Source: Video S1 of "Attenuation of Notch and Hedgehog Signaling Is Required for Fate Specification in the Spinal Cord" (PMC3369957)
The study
The authors use living zebrafish embryos to ask how progenitors in the ventral spinal cord become neurons. They focus on the lateral floor plate (LFP), two one-cell-wide domains flanking the medial floor plate, which contain LFP cells and Kolmer-Agduhr″ (KA″) interneurons.

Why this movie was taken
It is the lineage analysis. A Gata2-GFP transgenic embryo was injected with H2B-mCherry RNA into one blastomere at the 16- to 32-cell stage, so only scattered nuclei are red. Green is the Gata2-GFP reporter, used to identify KA″ cells within the LFP domain; it is not shown throughout, and the last frame shows green alone. Dorsal view, confocal projections, no drug treatment. Imaging began at the 3-somite stage (about 11 h post fertilization), with red stacks every 2 min. The printed clock runs from 00h02min to 11h30min. Numbered arrows mark tracked cells 1 to 5; a number plus a letter (such as 1a) marks a cell traced back to that cell. White dots mark medial floor plate cells. Scale bar 10 µm.

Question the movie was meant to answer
Where do the tracked cells and any progeny go, and which of them are Gata2-GFP positive at the end?

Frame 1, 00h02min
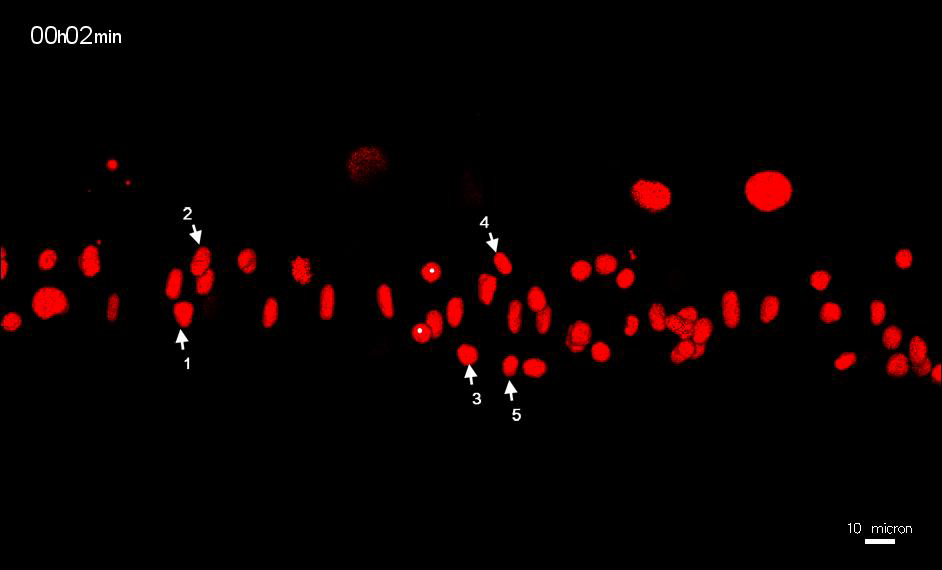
The ventral spinal cord is still being assembled here, and the tracked cells have yet to show what they will become. The two dotted medial floor plate cells still lie about 20 µm apart across the body axis, on either side of the row of elongated nuclei, so the labelled floor plate is not yet a single midline file flanked by one-cell-wide lateral floor plate (LFP). From other work, Hedgehog signals from the notochord and medial floor plate pattern this domain, KA″ cells become GABAergic neurons that contact the central canal, and LFP progenitors must lower both Notch and Hedgehog signalling to become KA″ cells (PMC6733594).

The experiment asks whether individual cells divide, where their progeny settle, and which ones switch on Gata2-GFP, the KA″ readout. Because H2B-mCherry binds chromatin and passes to daughters, it allows nuclei to be followed through mitosis; descendants of one injected blastomere are scattered among unlabelled neighbours, so empty areas are not empty of cells.

Cells 3 and 5 lie toward one edge of the row and cells 2 and 4 toward the other, while cell 1 is close to the midline. All five have compact, smooth nuclei, consistent with interphase. The transversely elongated nuclei along the axis are probably notochord, projected from below, and the very large ones probably belong to enveloping or yolk syncytial layers. GFP is not shown, so fate cannot yet be read.

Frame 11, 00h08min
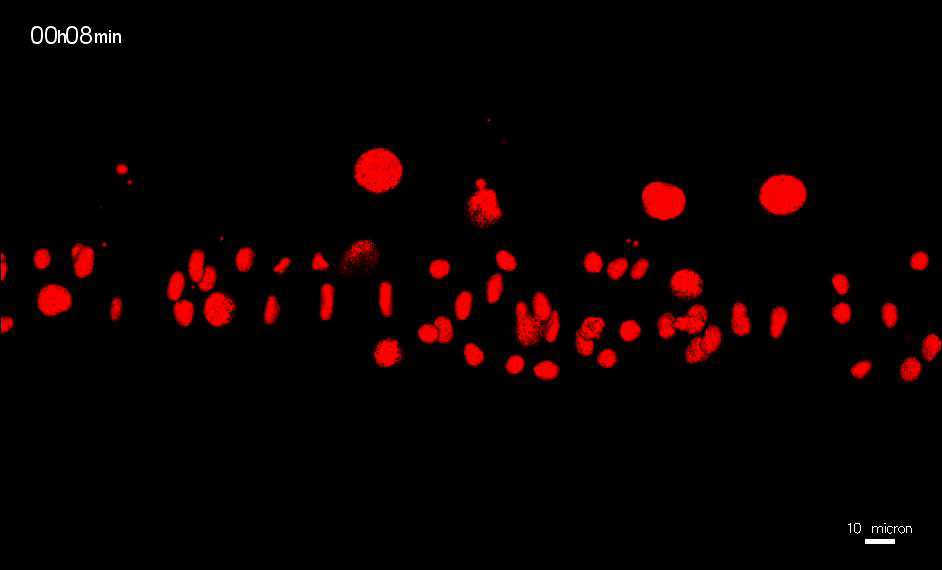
An unnumbered progenitor between cell 2 and the dotted medial floor plate cell on the same side divides, showing that cells in or close to the ventral neural tissue are still cycling. Its chromatin was already condensed and rough-edged at 00h02min; by 00h04min it had split into two plates, and by 00h08min these are two small, dense masses about 12 µm apart, consistent with telophase. Most of the separation happened within the first two minutes, as expected when anaphase spindle forces pull sister chromatids apart. The spindle lay along the body axis, so the daughters sit one behind the other, an arrangement that would help lengthen a narrow cell row. Whether this cell belongs to the LFP cannot be told from its nucleus.

Cells 1 to 5 keep smooth interphase nuclei and nearly the same neighbours. The large round nuclei appearing over the tissue are probably enveloping or yolk syncytial nuclei entering the imaged depth, rather than new neural cells.

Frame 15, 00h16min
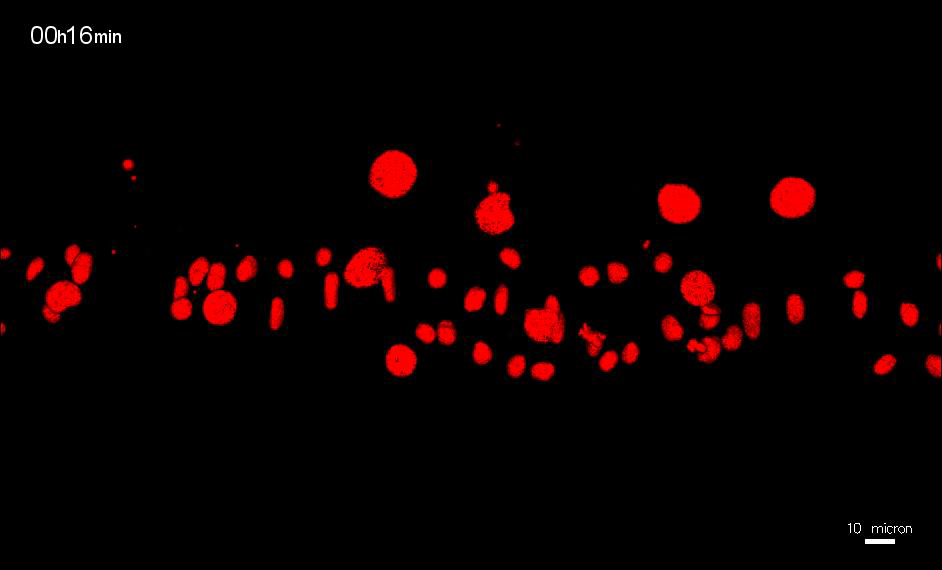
The spinal cord region is still proliferating, with three labelled cells at different stages of mitosis. The two daughters described in the last note were dense wedges at 00h08min. By about 00h12min they have become rounder interphase-like nuclei, still roughly 12 to 14 µm apart, as expected when chromatin decondenses and the nuclear envelope reforms.

A cell near the midline is entering mitosis. Its coarse, mottled chromatin becomes ragged and by 00h16min has projecting arms, probably condensed chromosomes in prometaphase; no sister plates have separated. Apoptosis is less likely, since it usually gives smooth, dense fragments. A second cell farther along the axis is ahead of it: its chromatin forms a narrow bar until about 00h10min, consistent with metaphase, and the bar is gone by 00h12min, leaving a small irregular mass. It has therefore probably passed through anaphase, with its sister hidden among overlapping neighbours.

Next to the condensing cell, an interphase nucleus moves about 7 µm away from the midline over the interval, faster than the general tissue drift. It could be moving within an elongated neuroepithelial cell, or the whole cell could be moving. Followed by position, cells 1 to 5 all stay in interphase, and fate remains unread.

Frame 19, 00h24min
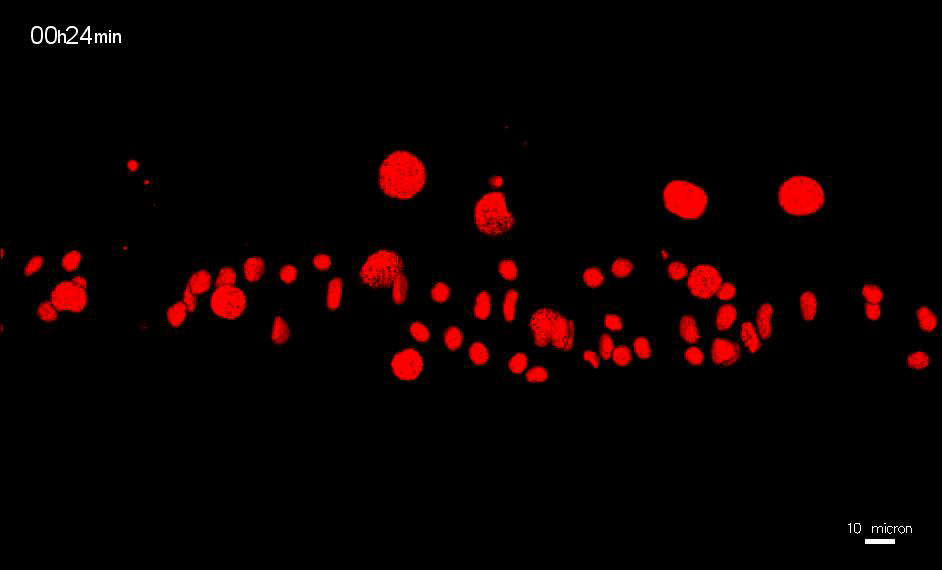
The progenitor that was condensing near the midline has now divided. Its chromatin was a ragged mass at 00h16min, was pulling into two pieces at 00h18min, and by 00h20min had become two small, dense bodies. They are now about 14 µm apart and still compact, consistent with telophase. This spindle lay obliquely, more across the body axis than along it, so divisions here do not share one orientation.

The second mitosis, farther along the axis, finishes too. Its small irregular mass smooths by 00h18min and is now compact and round, as expected when the nuclear envelope reforms. A small nucleus that emerges from overlap about 17 µm away across the axis, beside a larger oval one, is probably its sister, although their separation was hidden.

A neighbouring oval nucleus is probably starting the next division. It becomes coarse, elongated and rough-edged between 00h22min and 00h24min, suggesting chromosome condensation. These closely timed divisions point to a population still cycling actively, although LFP identity and fate remain unreadable.

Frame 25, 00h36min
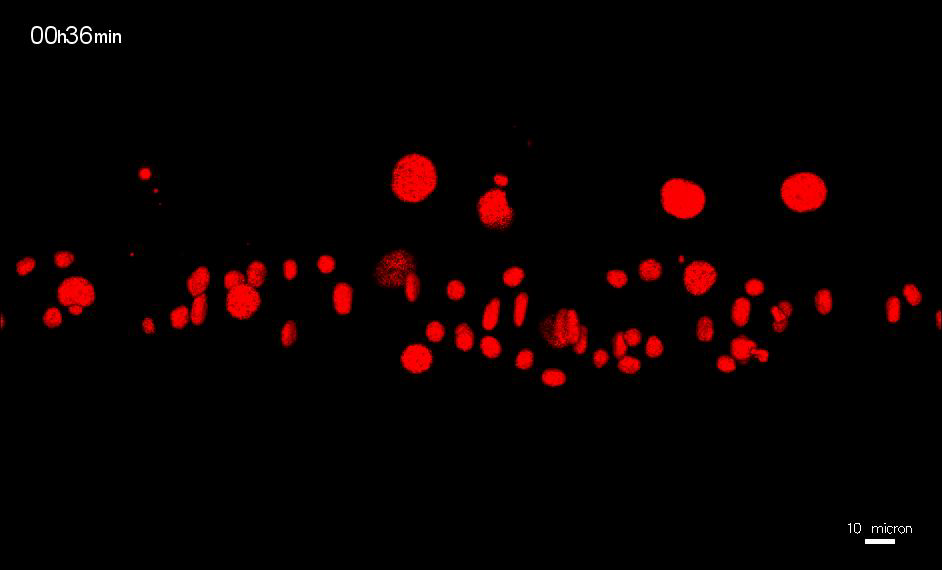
The progenitor that was starting to condense at 00h24min goes through mitosis over these twelve minutes. Its chromatin turns ragged by 00h26min, lines up as a narrow, plate-like band by about 00h30min, and splits into two masses by 00h32min, consistent with metaphase and then anaphase. By 00h36min the sisters are small, dense bodies about 15 µm apart across the body axis. One lies against a larger nucleus; the other overlaps an elongated neighbour, which is why that nucleus looks ragged.

The two daughters of the earlier oblique division have become rounder and smoother, about 12 to 13 µm apart, as expected when chromatin decondenses.

The trunk is also elongating. Nuclei at one end shift about 3 µm outward, while those toward the other end move roughly 5 to 10 µm the opposite way. This probably reflects convergent extension, which lengthens the zebrafish axis at this stage. The very large nuclei do not follow this pattern, supporting a separate layer. Fate remains unreadable.

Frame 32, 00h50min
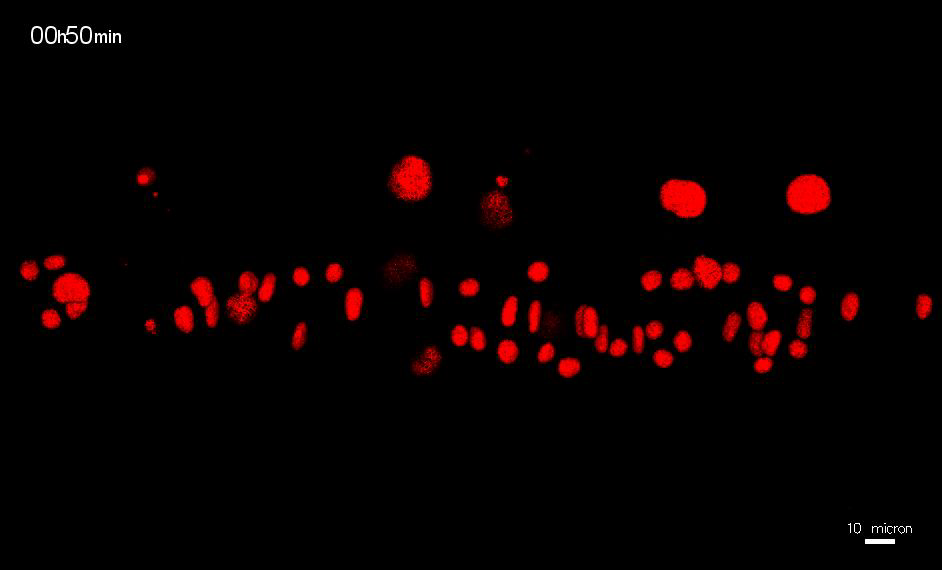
The trunk keeps lengthening, and there is now some sign of the narrowing that should go with it. Labelled nuclei barely shift at one end of the row but move about 9 to 10 µm outward at the other, stretching it by roughly 10 µm in 14 minutes. Several nuclei along both edges meanwhile move 2 to 3 µm toward the midline, which supports convergent extension, though not every edge nucleus does so. The large superficial nuclei lag behind: one small nucleus emerges from behind such a nucleus as the layers slide past each other, so this is not a division.

The last mitosis finishes. Its two dense bodies become round, smooth nuclei by about 00h40min and end about 18 µm apart across the axis, while the elongated nucleus that one of them overlapped is uncovered unchanged, supporting a separate layer. No new division is clear, suggesting a brief lull among labelled cells rather than cell-cycle exit.

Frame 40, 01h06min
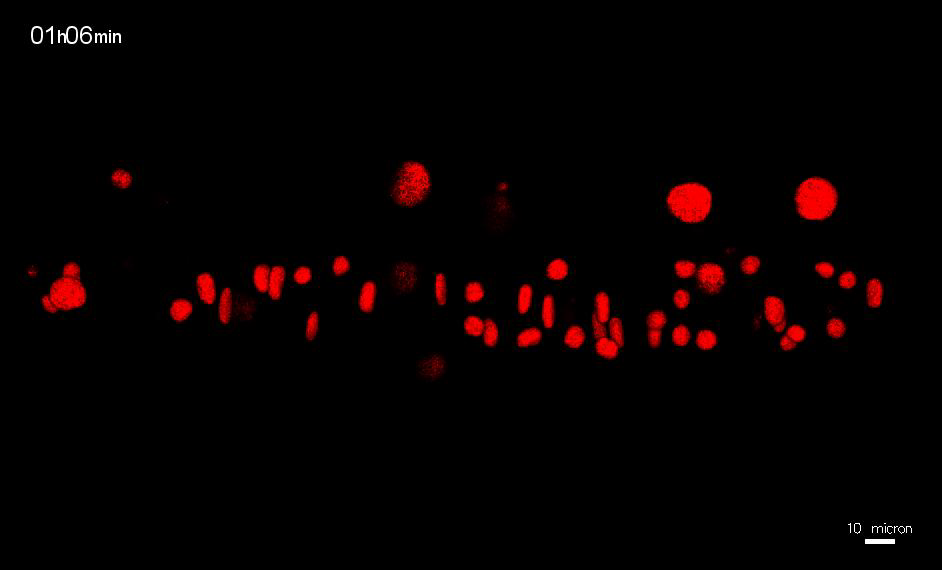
Convergent extension becomes clearer: the labelled field narrows across the body axis by about 5 µm in sixteen minutes while lengthening by roughly 7 µm. Most of the narrowing comes from nuclei on one edge, which move about 4 to 8 µm inward; those opposite hold position or shift slightly the same way, so some whole-embryo drift is included. Drift cannot explain the two dotted medial floor plate cells, which, followed by position, close from about 16 to 11 µm apart across the axis. The floor plate itself is therefore converging on the midline.

Neighbouring cells also slide at different rates. Several round nuclei advance 10 to 14 µm along the axis, while many transversely elongated ones advance only 4 to 8 µm. One round nucleus overtakes and overlaps an elongated one. If the elongated nuclei are notochord, neural tissue is probably shearing over it; intercalation within one layer could contribute.

No clear mitosis occurs, extending the lull among labelled cells. Several elongated and large nuclei fade gradually, more likely leaving the imaged depth than dying. Fate remains unreadable.

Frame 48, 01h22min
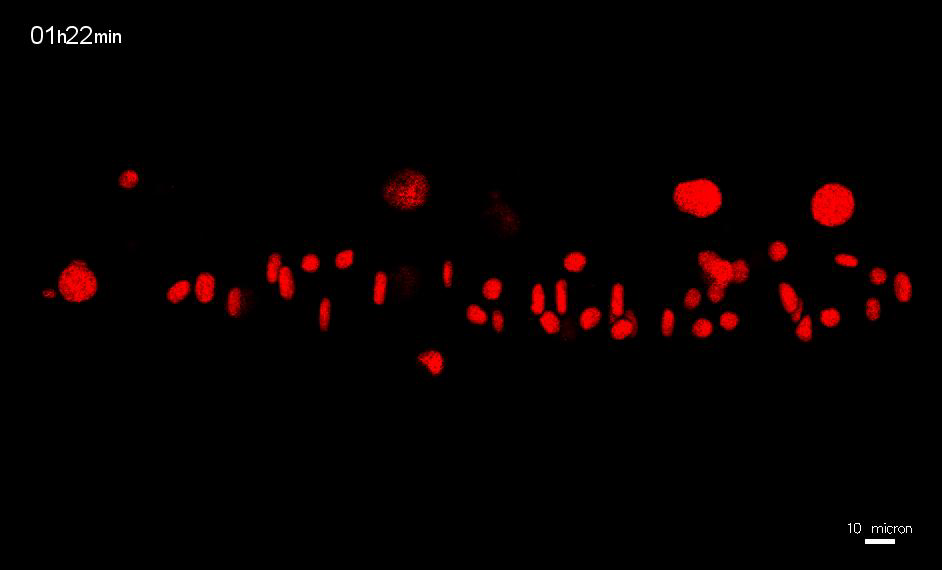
Neural tissue probably keeps shearing over the notochord as the axis lengthens, and cells that were stacked are now being pulled apart. A round nucleus that overlapped an elongated one advances about 12 µm along the axis and 7 µm across it, while the elongated one advances only about 4 µm. Farther along, two touching nuclei separate to roughly 9 µm because one travels twice as far as the other. Neither pair shows condensed chromatin, so these are not divisions. The whole row lengthens by about 10 µm, but both edges shift the same way, so only a few micrometres of this can be true narrowing; the two medial floor plate cells close to about 9 µm apart across the axis, and cell 2 is now only about 5 µm from the midline.

The lobed mass at one edge of the row is probably not a dividing cell: small round nuclei slide against or beneath a slower, large mottled nucleus, and another emerges from its far side.

Lateral to the row, a faint nucleus becomes bright, compact and wedge-shaped. It may be condensing for mitosis, dying, or entering the imaged depth. The mitotic lull otherwise persists.

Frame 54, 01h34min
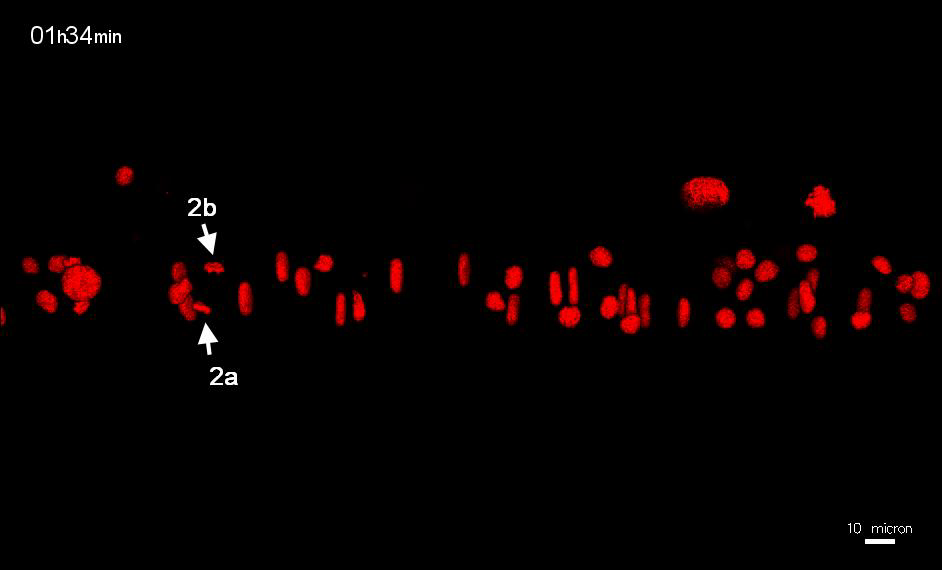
Cell 2 divides at the midline, ending the lull and giving the first division assigned to a tracked cell. It began about 16 µm to one side and has converged to within about 5 µm of the midline. Its chromatin is coarse at 01h26min and ragged by 01h30min; by 01h32min sister plates 2a and 2b lie about 9 µm apart, and by 01h34min about 14 µm, consistent with late anaphase. The spindle lies across the body axis and the sisters move to opposite sides. This fits the midline-crossing division known from the zebrafish neural keel and rod, which places one daughter on each side (PMC2791883). Fate remains unreadable.

One of the two sisters born at 00h04min slips about 13 µm inward from the row's edge after 01h26min, and its nucleus narrows and becomes uneven, so this cell is changing abruptly.

One very large superficial nucleus condenses into a spiky mass, probably prometaphase. This favours an enveloping-layer cell, because yolk syncytial nuclei normally stop dividing before this stage.

The lobed mass at the row's edge resolves into separate nuclei, supporting overlap. The wedge-shaped lateral nucleus rounds and fades without sister plates or fragments, probably leaving the imaged depth. Several nuclei appear together at 01h32min, suggesting a depth shift rather than divisions.

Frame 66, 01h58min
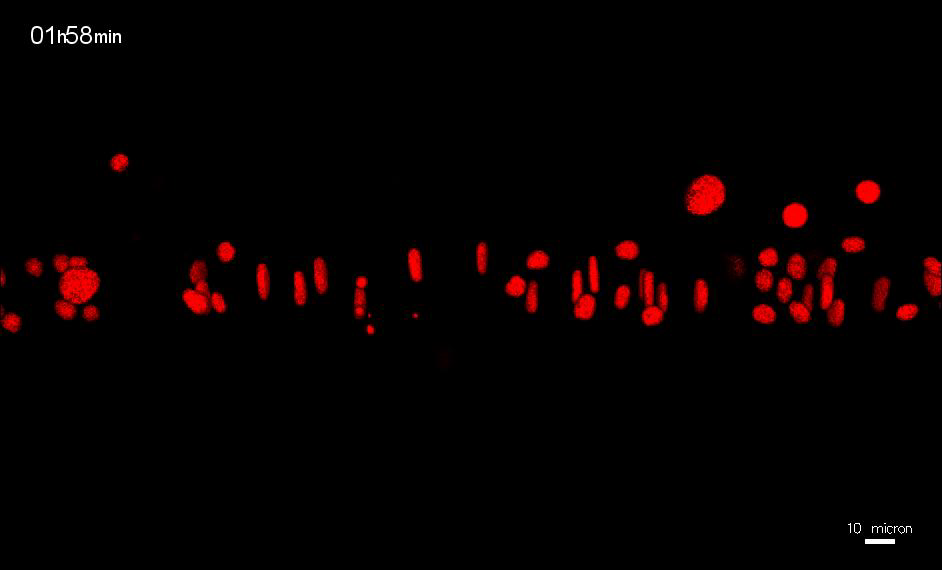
Two labelled sisters die within minutes of each other while other cells complete mitosis. Followed back by position, both come from the progenitor that divided at 00h04min and had stayed side by side at one edge of the row. The first, which had slipped inward and turned ragged, breaks into dense pieces by 01h42min; the second becomes lobed by 01h48 to 01h50min and fragments by 01h54min. Several unequal, rounded bodies form instead of paired plates, favouring apoptosis over division. The fragments move inward, and by 01h58min few remain, scattered up to about 18 µm, consistent with dispersal and perhaps engulfment by neighbours. Two sisters dying about 100 minutes after their birth suggests a shared cause, perhaps damage in the mother or a faulty mitosis; injection or imaging stress and developmental death remain possible.

Cell 2's daughters, followed by position because their labels are gone, have rounded into interphase-like nuclei about 17 µm apart, still on opposite sides of the row.

The superficial cell stays in prometaphase until about 01h42min and has separated its chromatin by 01h46min. Both daughters form smooth, round nuclei by 01h54min, about 26 µm apart in the end, supporting an enveloping-layer identity.

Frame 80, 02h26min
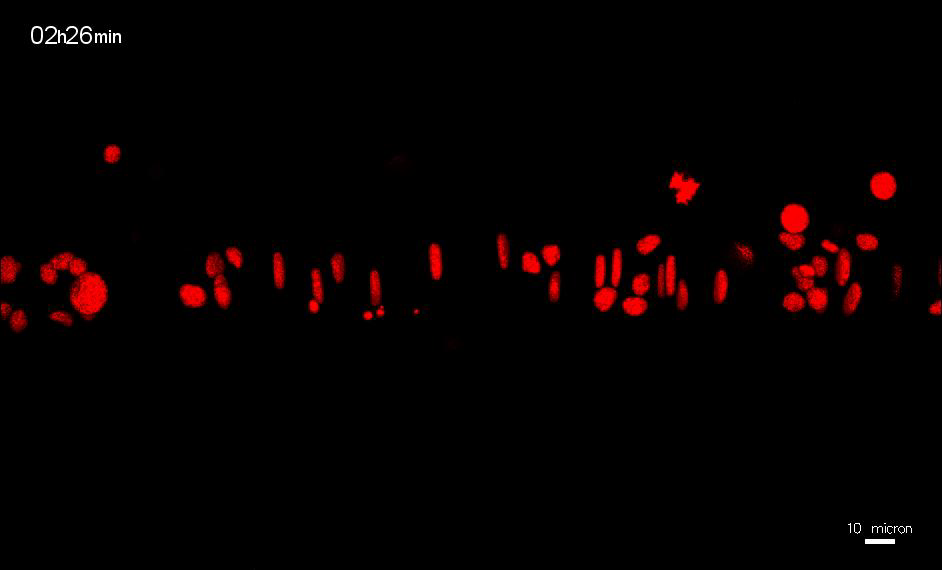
Another labelled cell divides within the axial row, probably a neural progenitor, so proliferation continues here after the two deaths. Its nucleus rounds up by 02h08min, its chromatin is ragged by 02h12min, and by 02h22min there are two dense, narrow masses. These now lie about 12 µm apart, set obliquely to the body axis, consistent with late anaphase or telophase. Paired masses of similar size favour division over another apoptosis. Followed by position, it is none of cells 1 to 5.

The medial floor plate is meanwhile becoming a single file. Its two dotted cells close from about 9 to 3 µm apart across the axis, and one now lies ahead of the other.

A second large superficial cell enters mitosis over the same period. Its mottled nucleus becomes ragged by 02h12min and contracts to a spiky mass, but 14 minutes later no sisters have separated. It may still be attaching chromosomes to the spindle. The earlier superficial daughters keep smooth interphase nuclei and drift to about 31 µm apart.

Several dense fragments of the dead cells persist, so clearance is incomplete after at least 28 minutes; whether neighbours have engulfed them cannot be seen.

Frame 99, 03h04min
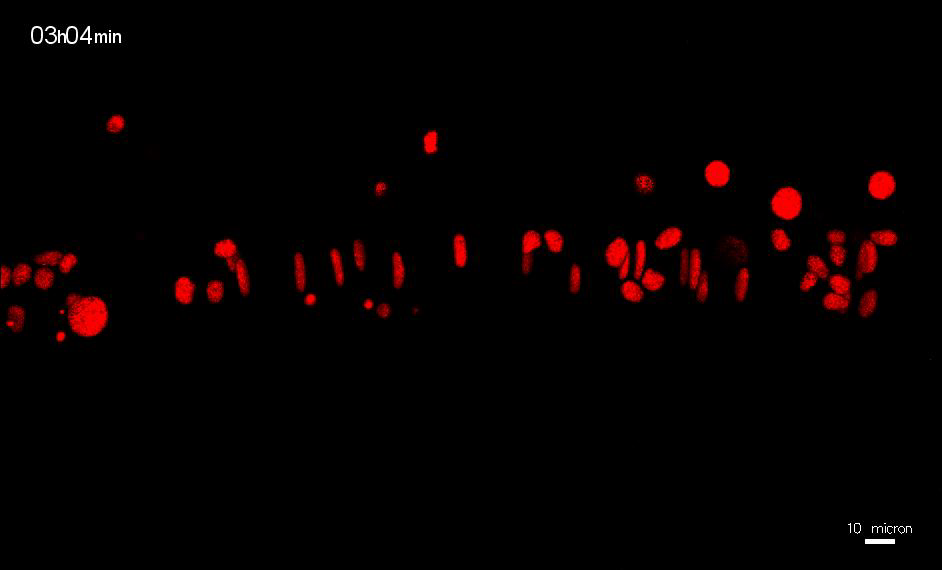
Cell 3 migrates toward and onto the midline before it has divided. Followed by position from the start, it slides about 15 µm across the row, passing elongated, probably notochordal nuclei that shift only about 3 µm the same way, and now lies at or just beyond the midline from its starting side. Its chromatin stays uncondensed, so this is not a division; either the cell is crossing or its nucleus moves within a cell spanning the neural keel. The two medial floor plate cells have meanwhile lined up along the midline, one about 8 µm ahead of the other, so convergence has brought the floor plate into single file here.

The axial pair from 02h26min looks round by 02h32min, supporting a completed division. The superficial cell separates its chromatin by 02h32min; one daughter becomes smooth and round by 02h44min, while the other stays small and dim, probably only partly within the imaged depth. A lateral cell also divides: ragged at 02h52min, its chromatin is in two masses by 02h58min, about 23 µm apart at the end.

Near one end of the row, another cell probably dies: a crescent of condensed chromatin at 02h32min breaks into unequal beads by 02h38min, favouring apoptosis. Earlier fragments also persist, so clearance remains slow.

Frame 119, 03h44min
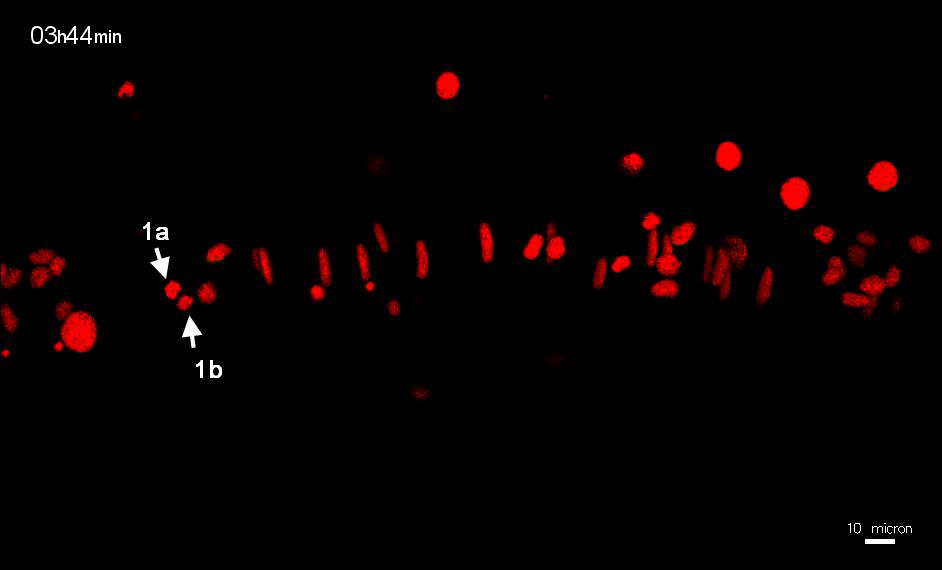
Cells 3 and 1 divide in quick succession, about two hours after cell 2, so three of the five tracked cells were still cycling progenitors. Cell 3, which began on the other side of the row, divides at or just beyond the midline. Its large nucleus becomes ragged by 03h26min and is a narrow, tilted band by 03h30 to 03h34min, consistent with metaphase. Sister plates part at 03h36min and lie about 12 µm apart at 03h38min and about 17 µm apart at 03h44min. They separate at right angles to the band, mainly across the body axis: 3b settles at the outer edge opposite cell 3's starting side, and 3a returns toward that starting side, near the midline. As with cell 2, a midline position and a transverse spindle go with bilateral daughters.

Cell 1 is ragged by 03h34min and probably in prometaphase at 03h38min; by 03h44min 1a and 1b are compact masses about 6 µm apart on an oblique axis, consistent with anaphase. Whether either pair will differ in fate is still unreadable.

One daughter of the lateral division swells into a smooth, round nucleus about 8 µm wide while its sister fades. This size suggests a superficial rather than neural cell. Some dense fragments persist, so clearance remains incomplete.

